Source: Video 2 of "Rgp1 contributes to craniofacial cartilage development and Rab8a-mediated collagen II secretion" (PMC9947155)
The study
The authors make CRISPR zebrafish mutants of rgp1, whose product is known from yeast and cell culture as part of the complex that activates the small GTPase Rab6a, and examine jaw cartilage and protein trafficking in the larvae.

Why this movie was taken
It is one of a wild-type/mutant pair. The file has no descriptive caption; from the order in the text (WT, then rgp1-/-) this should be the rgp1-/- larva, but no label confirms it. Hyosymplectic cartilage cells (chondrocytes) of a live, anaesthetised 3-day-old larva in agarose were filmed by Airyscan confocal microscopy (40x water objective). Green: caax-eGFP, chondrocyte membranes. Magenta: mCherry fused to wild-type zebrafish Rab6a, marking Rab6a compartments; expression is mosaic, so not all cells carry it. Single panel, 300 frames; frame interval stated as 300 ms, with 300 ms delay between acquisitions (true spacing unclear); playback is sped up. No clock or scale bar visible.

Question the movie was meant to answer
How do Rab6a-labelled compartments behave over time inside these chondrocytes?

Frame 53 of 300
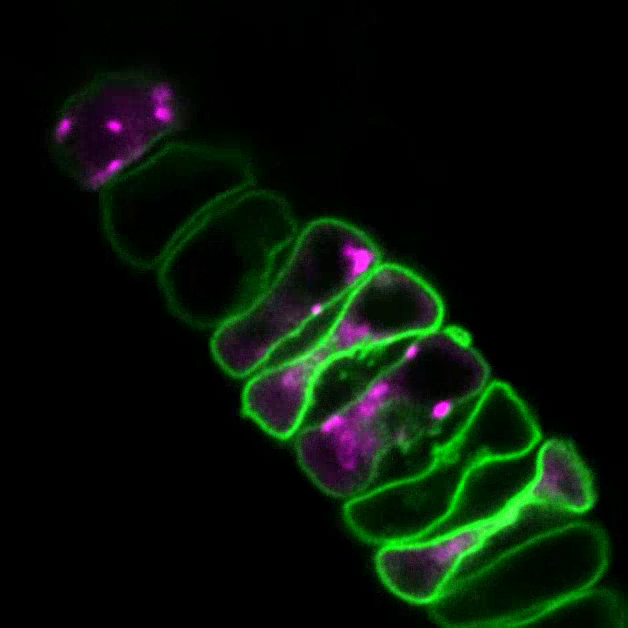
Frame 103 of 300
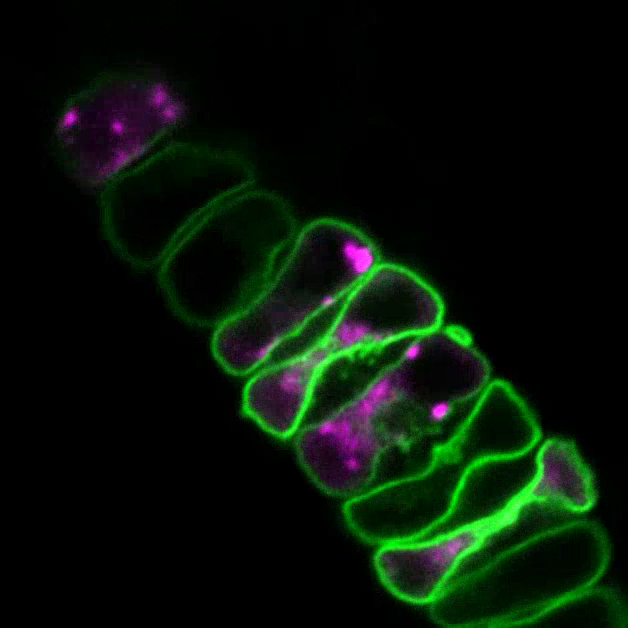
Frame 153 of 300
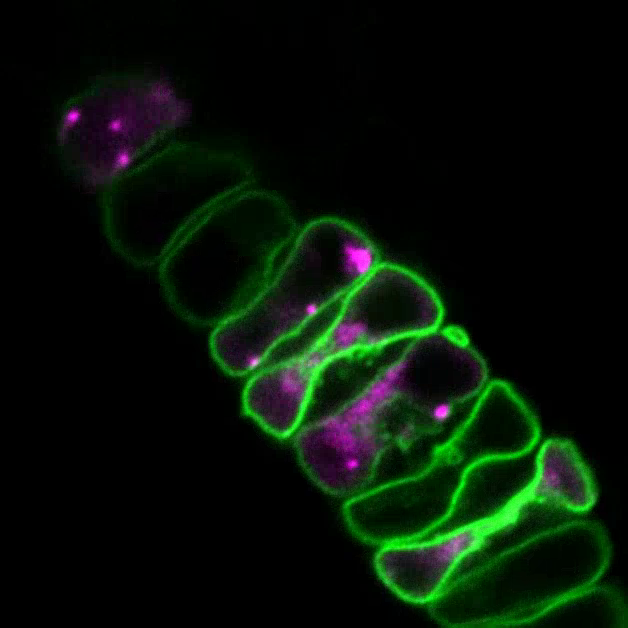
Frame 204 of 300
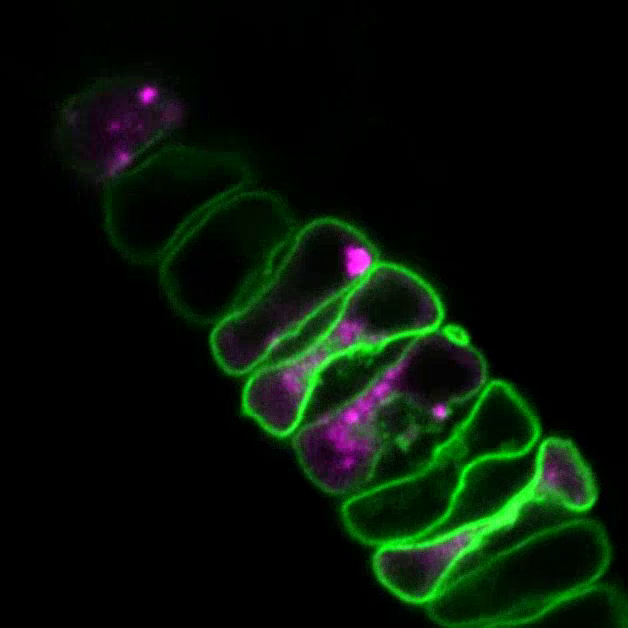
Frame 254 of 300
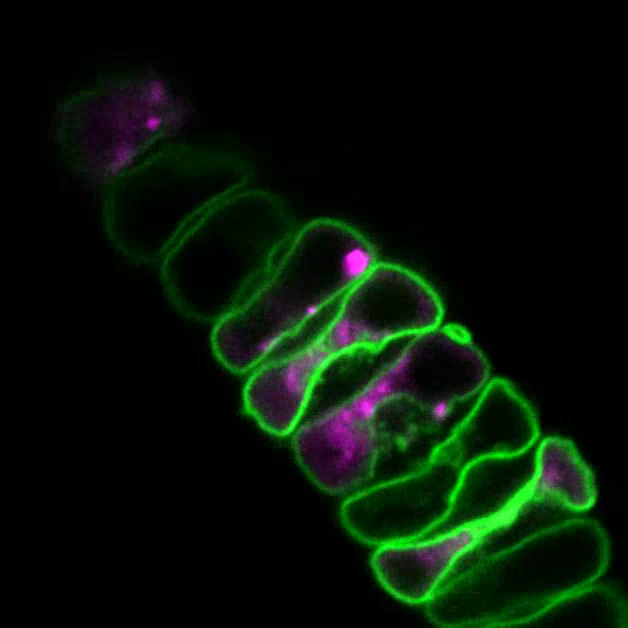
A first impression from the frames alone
A Rab6a body travels to the mid-cell pool, then a bead is distinct again at the tip before the pool smooths. Seen: the body moves inward along the margin between about 105 and 140 and becomes part of the pool tip. At 180-188 a distinct bead sits slightly back along the same path, and by 197-204 the tip is a smooth taper. The oval body across the same dark space stays still. Inference: docking, partial retreat and later absorption, which would be prolonged tethering before fusion. A new bead budding from the tip, or depth changes, are alternatives. Delayed fusion after arrival would matter if Rab6a activation is impaired, but genotype is unlabelled.

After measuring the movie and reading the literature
Rab6a bead nears the Golgi pool and hovers
In one mutant cartilage cell a bright Rab6a bead slides towards the central Golgi-like pool and then shifts back and forth just short of it, with no merger seen up to about frame 216, and one bead in the wild-type movie also approaches its pool and waits beside it.

What cannot be tested comes first. Fusion, tethering and the cause of the movement need photoactivation, z-stacks or Golgi markers, and a mutant effect needs dwell times from many beads. This report concerns one bead in one mutant cell and one comparison bead in the single other movie.

Rab6a marks Golgi membranes and the carriers that leave and return to them. The first reader saw a Rab6a body travel to the mid-cell pool, join its tip, reappear as a bead and be absorbed, and suggested delayed fusion through impaired Rab6a activation.

The journey is real. The bead slides about 36 px along the margin between frames 101 and 143, far above the 2 px drift, and its distance to the pool peak falls from 47 to 18 px. The outward shift is also real: 26-32 px at frames 160-174, then about 19-20 px again by 195-204.

Joining and absorption in the stated frames are not supported. A separate bead peak is found in every frame, about 17-18 px or more from the pool peak through 204, and it is still resolved at 197-204 and to about 216. Against this, the line profile does look merged at 144-150, a 5.8 px step at 167 allows a swap of identity, and after 216 the peak weakens, so later absorption remains open. The fading oval and changing green pattern indicate slow depth change, which probably contributes.

In the other movie one bead moves about 17 px to its pool margin by frame 144 and stays beside it until about 180; a dimmer spot then lies further out, probably the same bead leaving. Figure 2B identifies that movie as wild type and this one as rgp1-/-. Waiting beside the pool is therefore not seen only in the mutant, but one bead each cannot compare durations.

The paper plots pooled track length and speed. Figure 2C uses this very bead as its mutant example, nearly still over 3.2-14.0 s, which matches an early stretch ending near frame 22. The montage omits the later run; this does not contradict the pooled statistics.

The nearest known work shows Rab6 vesicles reversing direction in HeLa cells (PMC7710357). What is left is one in vivo example near a Golgi-like pool. The best reading is ordinary back-and-forth carrier movement partly through the focal plane (about 0.65); delayed fusion caused by lost Rgp1 is about 0.05.

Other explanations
1. Depth change is the whole story after arrival (about 0.17). For: bead brightness falls 206 to 133 and recovers to 171-179; oval fades and green decorrelates; a diffuse wedge appears outward of the bead at 150-190. Against: the bead peak shifts about 10-14 px while the pool peak stays put. As a contributor it is likely.

2. The first body merged or left the plane and a second bead budded or came into view (about 0.11). For: dimming at 146-170, the 5.8 px step at 167, a faint second streak. Against: a bead peak is present in every frame.

3. Prolonged tethering then delayed fusion because Rab6a activation is impaired (about 0.05). For: the cell is rgp1-/- (Fig. 2B); yeast Ric1-Rgp1/Ypt6 acts in vesicle tethering through GARP (PMC10094427); the bead weakens after 216, so late absorption is open. Against: no fusion seen in the reported window, pool does not brighten, and 1 wild-type bead also waits beside its pool for about 36 frames.

4. Drift or repeated frames: rejected; about 0.01.

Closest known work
Nearest: PMC7710357 (opened at passages). Rab6 vesicles in HeLa cells switch direction and a small fraction run to microtubule minus ends. Same: bidirectional Rab6 carriers. Differs: cultured cells, carriers heading for the plasma membrane. Left as new: one example beside a Golgi-like pool in a live zebrafish chondrocyte.

PMC9947155 (source, opened): same cell and bead in Fig. 2C; pooled motion only.

PMC10094427 (opened at passages): review; yeast Ric1-Rgp1/Ypt6 mediates vesicle tethering to the TGN through GARP. Same pathway; no dwell of a single carrier.

PMC2714578 (opened at passages): retromer carriers move to the TGN and Rab6IP1 helps recognise them. Same: centripetal carriers and a Rab6-linked tether. Differs: SNX markers, cell culture.

PMC8750537 (opened at passages): RAB1 tubules less motile and less prone to reach the Golgi after Arp2/3 inhibition. Differs: ER-to-Golgi, drug.

PMC6605799 (opened at passages): RAB6 carriers and secretion sites; passages found held nothing on a Golgi-edge dwell.

PMC5665954 (search opening only): RAB6 fission and exit at Golgi hotspots.

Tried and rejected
- Merger at 140-150: not supported by 2D tracking, although the one-dimensional profile looks merged there.
- Smooth absorption by 197-204: not supported; later absorption stays open.
- Mutant specificity: not supported by 1 wild-type bead; no rate was measured in either genotype.
- Pool gaining signal on arrival: no rise, weak test.
- Drift and repeated frames: excluded.
- Unlabelled genotype: resolved by Fig. 2B.
- A check crashed partway and was rerun as a check. The a check wild-type line profile is unreliable after about 181, because its search was limited to positions 5-40 and it switched to the pool edge.

